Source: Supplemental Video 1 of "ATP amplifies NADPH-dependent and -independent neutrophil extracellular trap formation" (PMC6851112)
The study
The authors isolate neutrophils from mouse bone marrow, stimulate them in vitro with the calcium ionophore A23187 or with PMA, and test whether extracellular ATP and the Panx1 channel play a part in the release of DNA as extracellular traps (NETosis).

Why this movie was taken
It is an example of time-lapse imaging of a whole population of stimulated neutrophils, alongside plate-reader measurements. Cells (probably wild-type; not stated for the movie) sit in a 96-well plate with 1 µM A23187. Green is a nucleic acid dye: the main text and methods say SYTOX green, which does not enter intact cells and binds extracellular DNA; the supplement's legend says YO-PRO-1. There is one panel, on a widefield high-content microscope; the field looks like a 3 x 3 mosaic, but the paper does not say so. Recording starts after 30 min of stimulation. The methods give one image every 10 min for 5 h, but this file has only 10 frames (about 7 distinct), so its frame timing is uncertain. No clock or scale bar is visible in the frames supplied.

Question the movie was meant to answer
Does green dye signal change across the neutrophil population during A23187 stimulation, and if so, how and when?

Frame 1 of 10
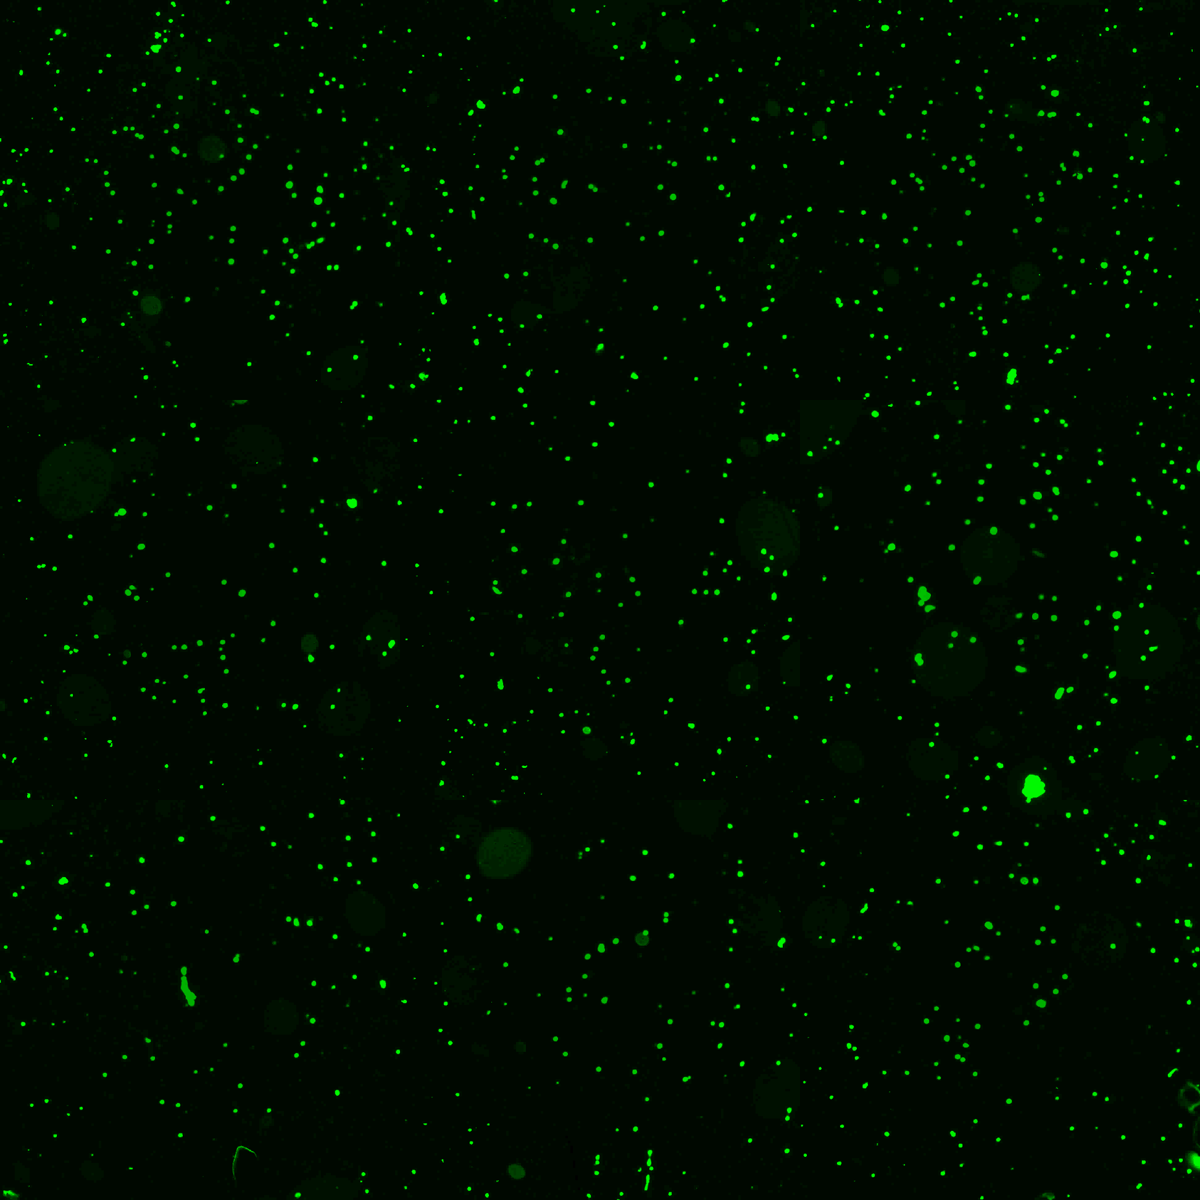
Mouse bone-marrow neutrophils are short-lived killers with lobed nuclei, and they can expel their own chromatin as extracellular traps. Here A23187 carries calcium across their membranes. In other work, calcium ionophores hyperactivate citrullinating enzymes such as PAD4, which loosens chromatin and can end in DNA extrusion (PMC5095114). Whether that step is needed is disputed: human neutrophils still made A23187-induced traps when these enzymes were inhibited (PMC5496738). The study asks whether ATP released through Panx1 feeds the process.

The dye reports access to nucleic acid. If it is SYTOX, a bright cell has lost membrane integrity or exposed its DNA; if it is YO-PRO-1, entry through open channels such as Panx1 could also label a cell that is still intact. Unlabelled neutrophils are invisible, so the responding fraction cannot be read from this frame.

After about 30 min of ionophore, roughly 1,350 scattered bodies are already dye-positive. Nearly all are compact, separate spots, so their DNA appears still confined to nucleus-sized bodies rather than spread as traps. The few larger bright masses are probably cell clumps or pooled DNA. Without a pre-stimulus image, early responders cannot be told from cells killed during isolation. The large faint discs are probably out-of-focus material, not swollen neutrophils.

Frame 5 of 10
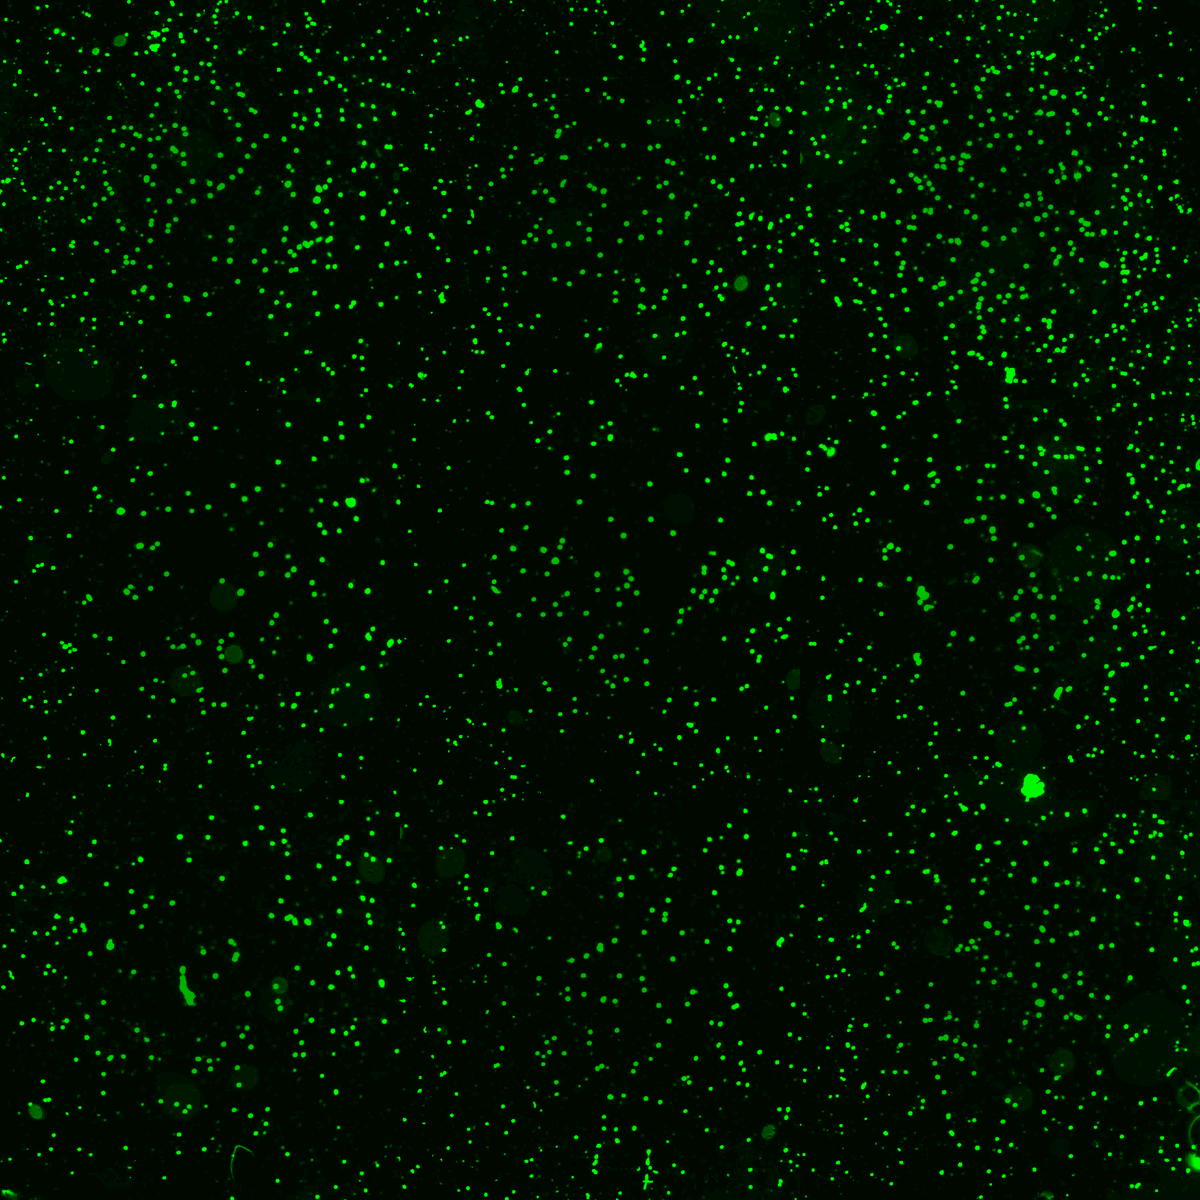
Many more neutrophils have become dye-accessible under the sustained calcium load: positives have risen about 2.3-fold, to roughly 3,100. Most of that gain is recent. Positives grew by only about a tenth to a fifth at each of the three preceding frames, then by about half into this one, so a slow trickle of cells is giving way to faster recruitment, if the frames are evenly spaced. New spots appear throughout the spaces between earlier ones, most densely toward the upper part and one side, with no obvious front spreading from the first responders. This suggests that each cell crosses its threshold at its own time, though the denser regions may simply hold more cells, and signals such as ATP passing between neighbours cannot be excluded.

Most new spots are still compact and separate, and many of the newest are small and faint, as expected if dye has only begun to enter. The cells have therefore let dye reach their nucleic acid, but few have visibly cast it out as broad traps. This fits chromatin held within a leaky cell, a stage known from other NETosis work, but also calcium-driven lysis, or channel entry if the dye is YO-PRO-1. Settling cells may add a few spots. Large bright clumps persist in place, so the rise comes mainly from newly labelled single cells.

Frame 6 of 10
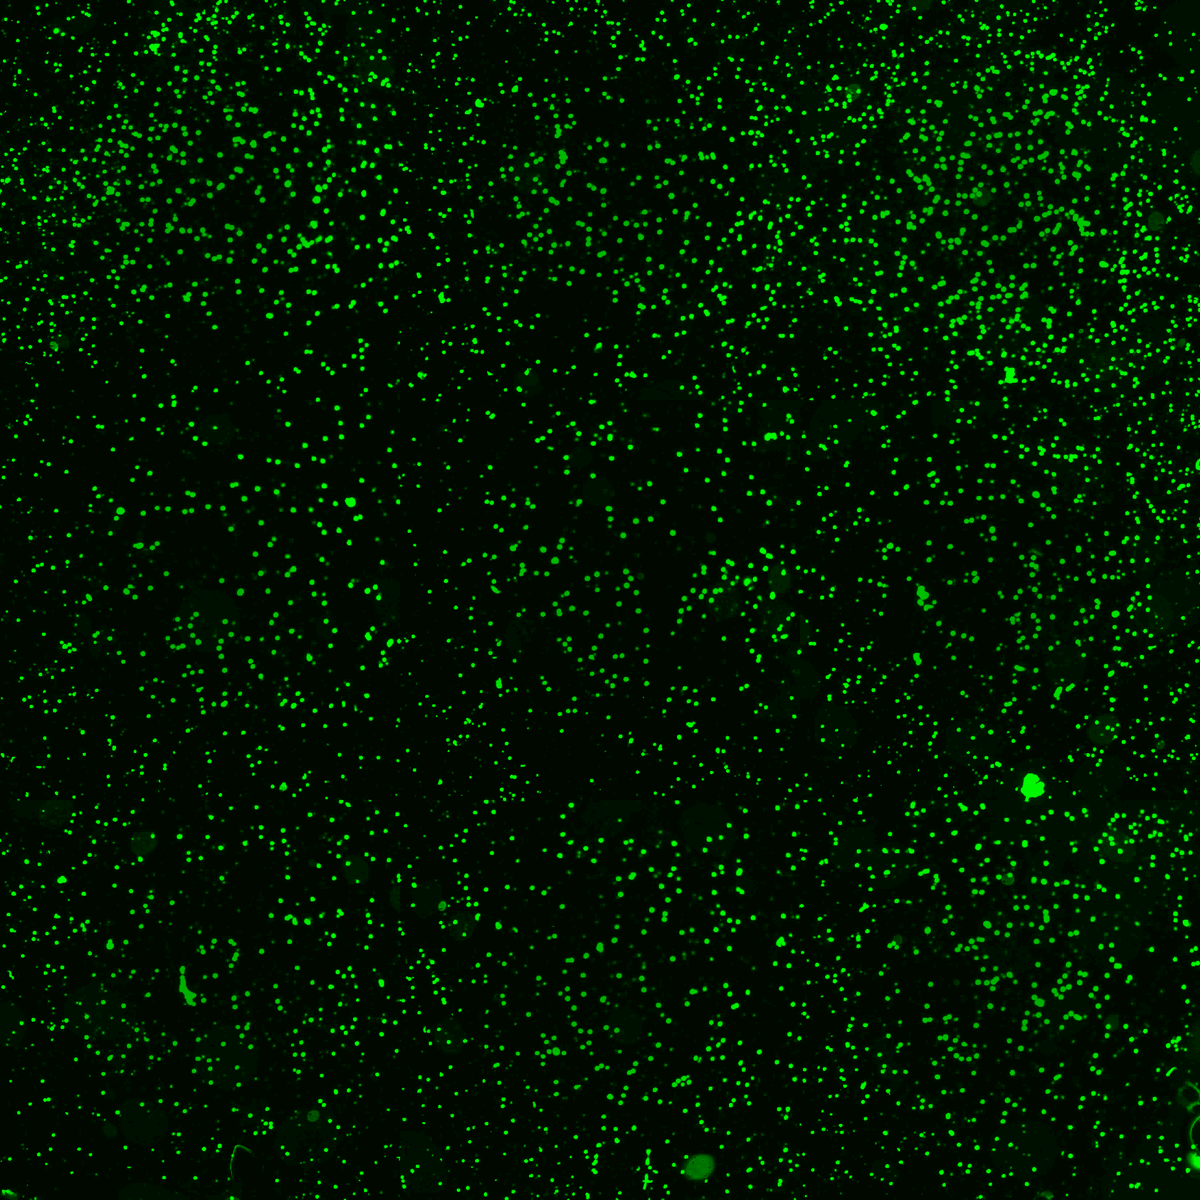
The neutrophil population is responding faster per frame: sustained calcium entry keeps pushing more cells past the point where dye reaches their nucleic acid. Positive cells rise by about three-quarters in this one step, to roughly 5,400, while earlier ones almost all stay lit in place, as expected if membrane failure is lasting. The uncertain frame timing means this large step does not prove acceleration in real time. Many spots that were faint a frame ago are now bright and broader, so dye fills each cell over more than one frame rather than in an instant.

Newcomers appear across the field. Crowded regions add the most in number, but sparse and crowded regions grow by nearly the same proportion. That is what independent responses in an unevenly seeded population would give, although local ATP or other released signals could still contribute.

The chromatin still mostly forms compact bodies, without obvious spread traps. The larger, dimmer spots recur at the centre of every mosaic tile, where the signal is cut off at a fixed, lower ceiling, so they are not evidence of decondensation. The faint discs come and go between frames, supporting drifting material rather than swollen neutrophils.

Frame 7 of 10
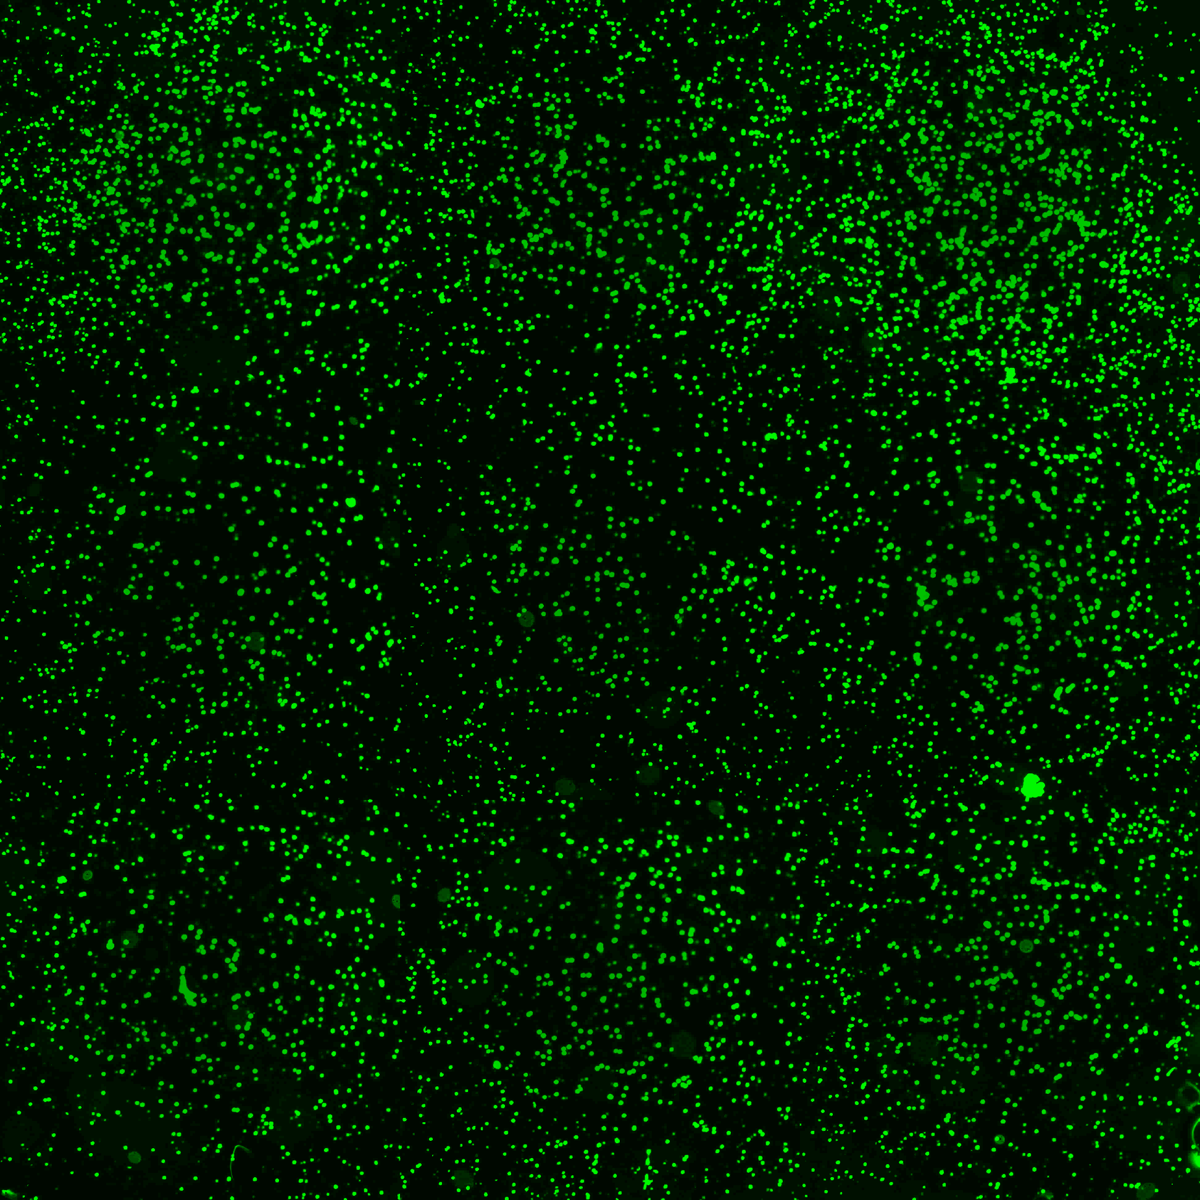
The neutrophil pool is not yet exhausted: another large group of cells has become dye-accessible, raising the positives by roughly half again with no sign of a plateau. The ionophore reaches all the cells at much the same time, so this staggered response probably reflects differences between them, such as maturity in the marrow, PAD4 content, or how long their pumps and ATP reserves can resist the calcium load.

Sparse regions gain cells as well as crowded ones, so close packing is not required, although diffusible ATP could still help. Earlier positives mostly stay lit in place, so their DNA has neither visibly dispersed nor been degraded.

In the densest areas, positive cells now touch and form short chains, but individual rounded bodies can still be made out. This looks like neighbours becoming labelled, not traps merging. Loss of the membrane barrier, or channel entry if the dye is YO-PRO-1, therefore remains better supported than broad chromatin release.

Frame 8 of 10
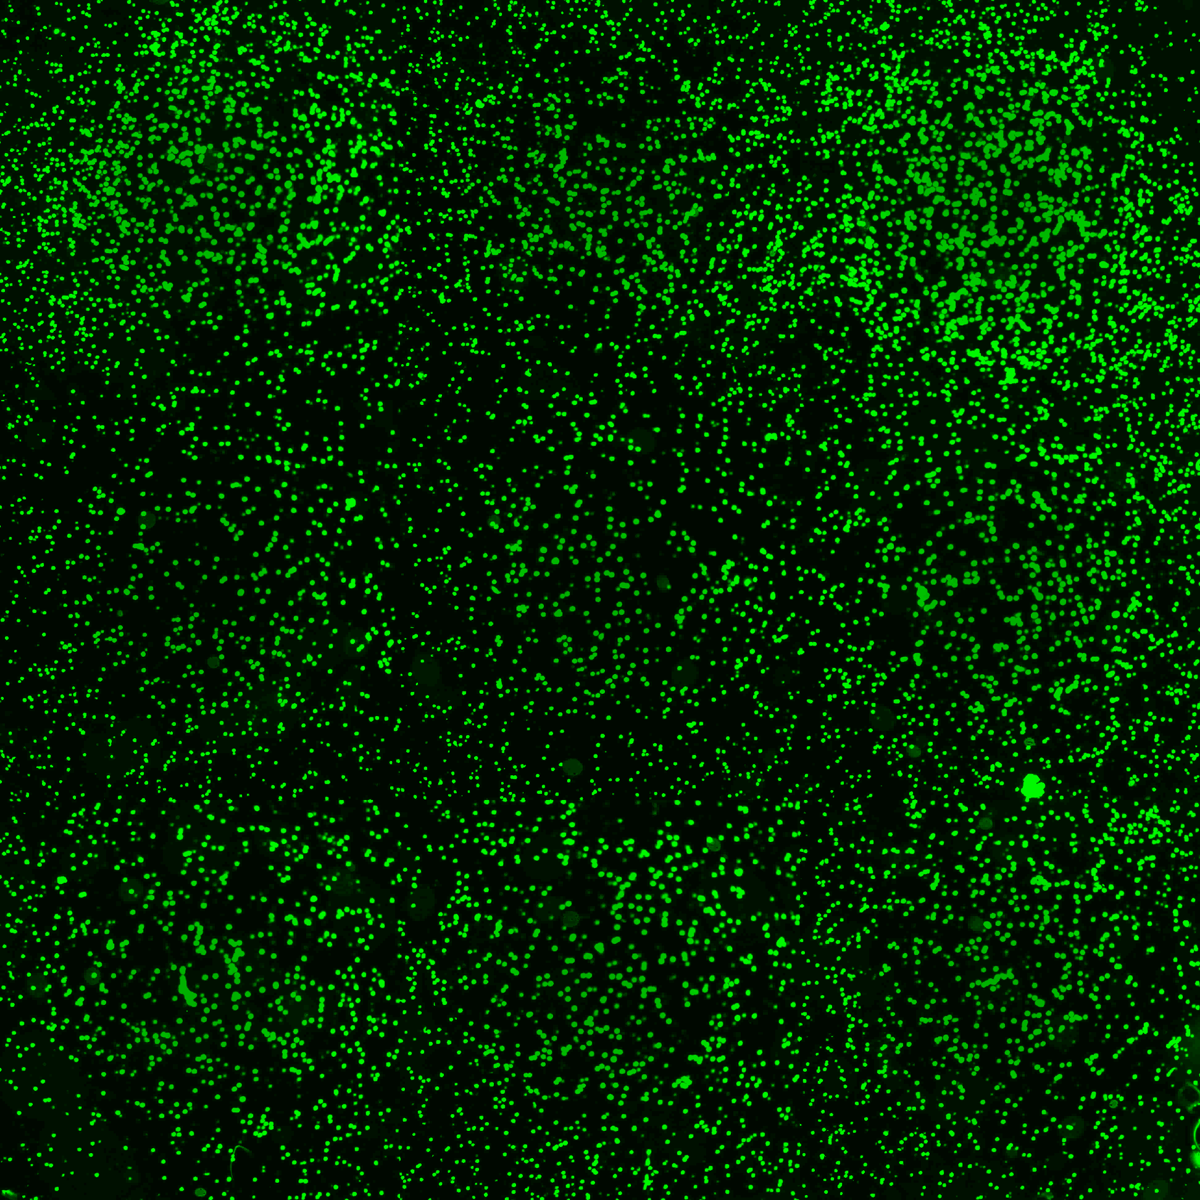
The neutrophils are still losing their barrier to the dye: positive cells rise by about a quarter, to roughly 9,700. The already crowded upper regions add the most cells in number, but the proportional gain is similar in crowded and sparse areas. That is what would be expected if every region held the same mix of fast and slow responders and differed mainly in how many cells lie there. ATP or material from dying cells pushing close neighbours over threshold should have favoured the crowded areas, so strong local recruitment gains no support here. A weak effect, or a signal that spreads through the whole well, remains possible, and the unlabelled cells needed to test it remain unseen.

Earlier positives persist in place, and newcomers fill the gaps between them, so chains become clusters. Most bodies within these clusters remain rounded and distinct, without obvious strands or clouds of DNA. The chromatin has probably become accessible without dispersing widely, although thin, dim traps could escape detection at this scale. Touching cells make the total less exact, but even sparse areas add somewhat fewer new cells than in the previous step, so recruitment per frame is no longer rising.

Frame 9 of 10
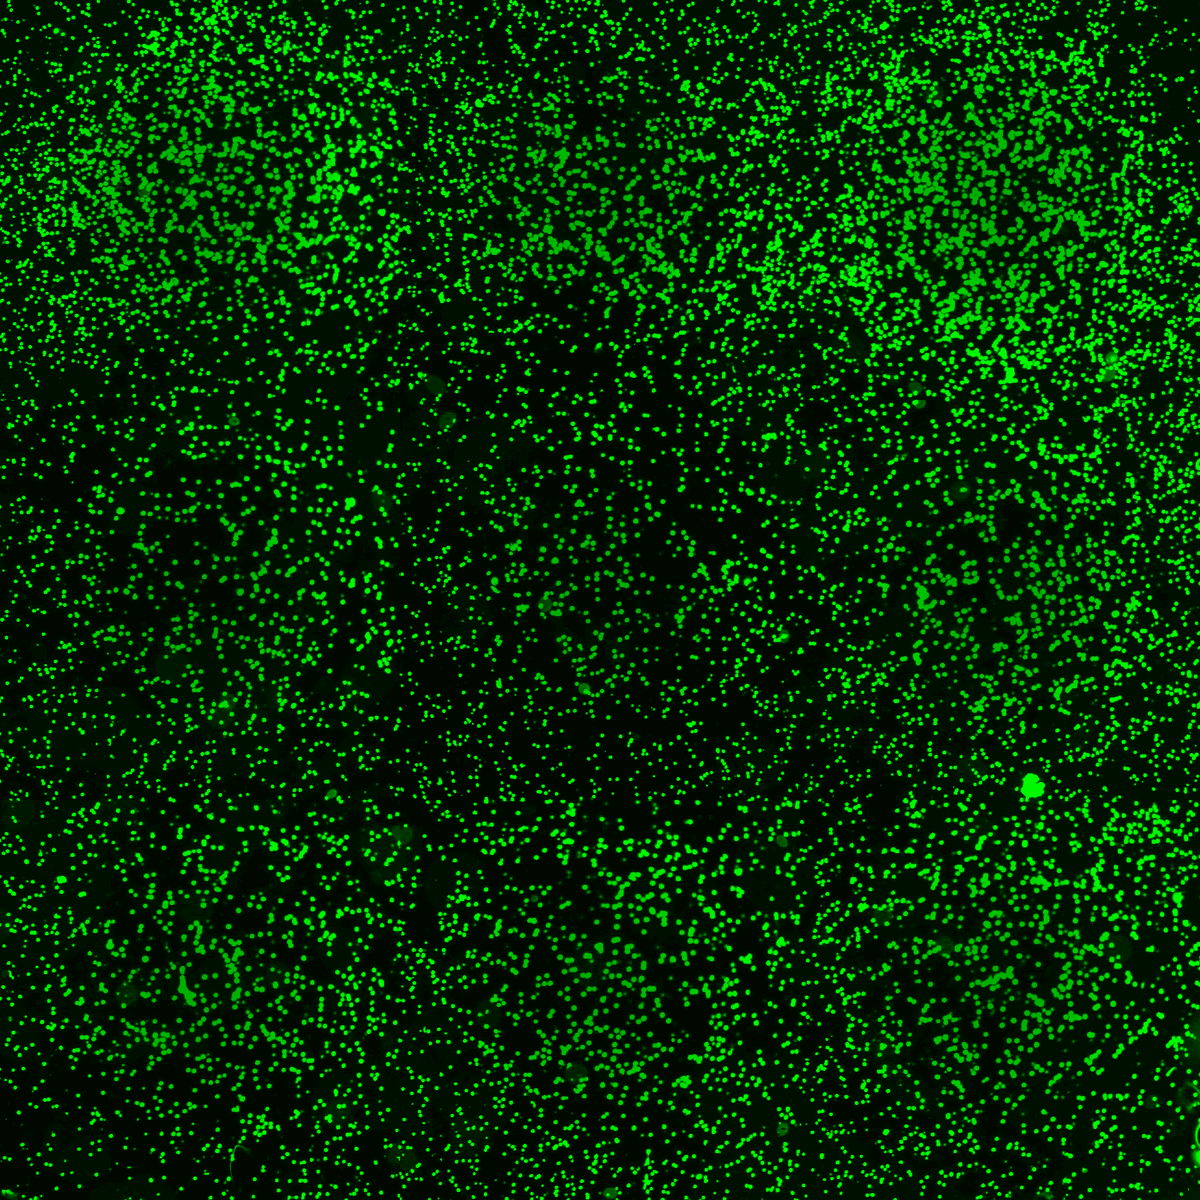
Neutrophils are still crossing the threshold for dye access late in the recording, with positives up by about a fifth, to roughly 11,700, and nearly as many new cells as in the previous step. Some cells have therefore withstood the ionophore's calcium load far longer than the first responders, and there is still no clear plateau. The crowded upper regions again add the most cells in number, while sparse areas grow at least as much in proportion. Local cell number is therefore enough to explain where newcomers appear, though released ATP remains possible.

Long-positive cells stay in place and keep about the same size while gaps between them fill. Cells first labelled one frame earlier look slightly broader, but bright spots are clipped by the detector, so more dye alone would widen them. In human neutrophils given A23187, nuclei swell before the plasma membrane ruptures (PMC10418979). Here swelling before dye entry is invisible, and any after it cannot be separated from filling with dye. With no obvious clouds or strands, the signal still reports accessible nucleic acid, probably through leaky membranes, better than it reports spread traps. Calcium-driven lysis remains a serious alternative to complete NETosis.

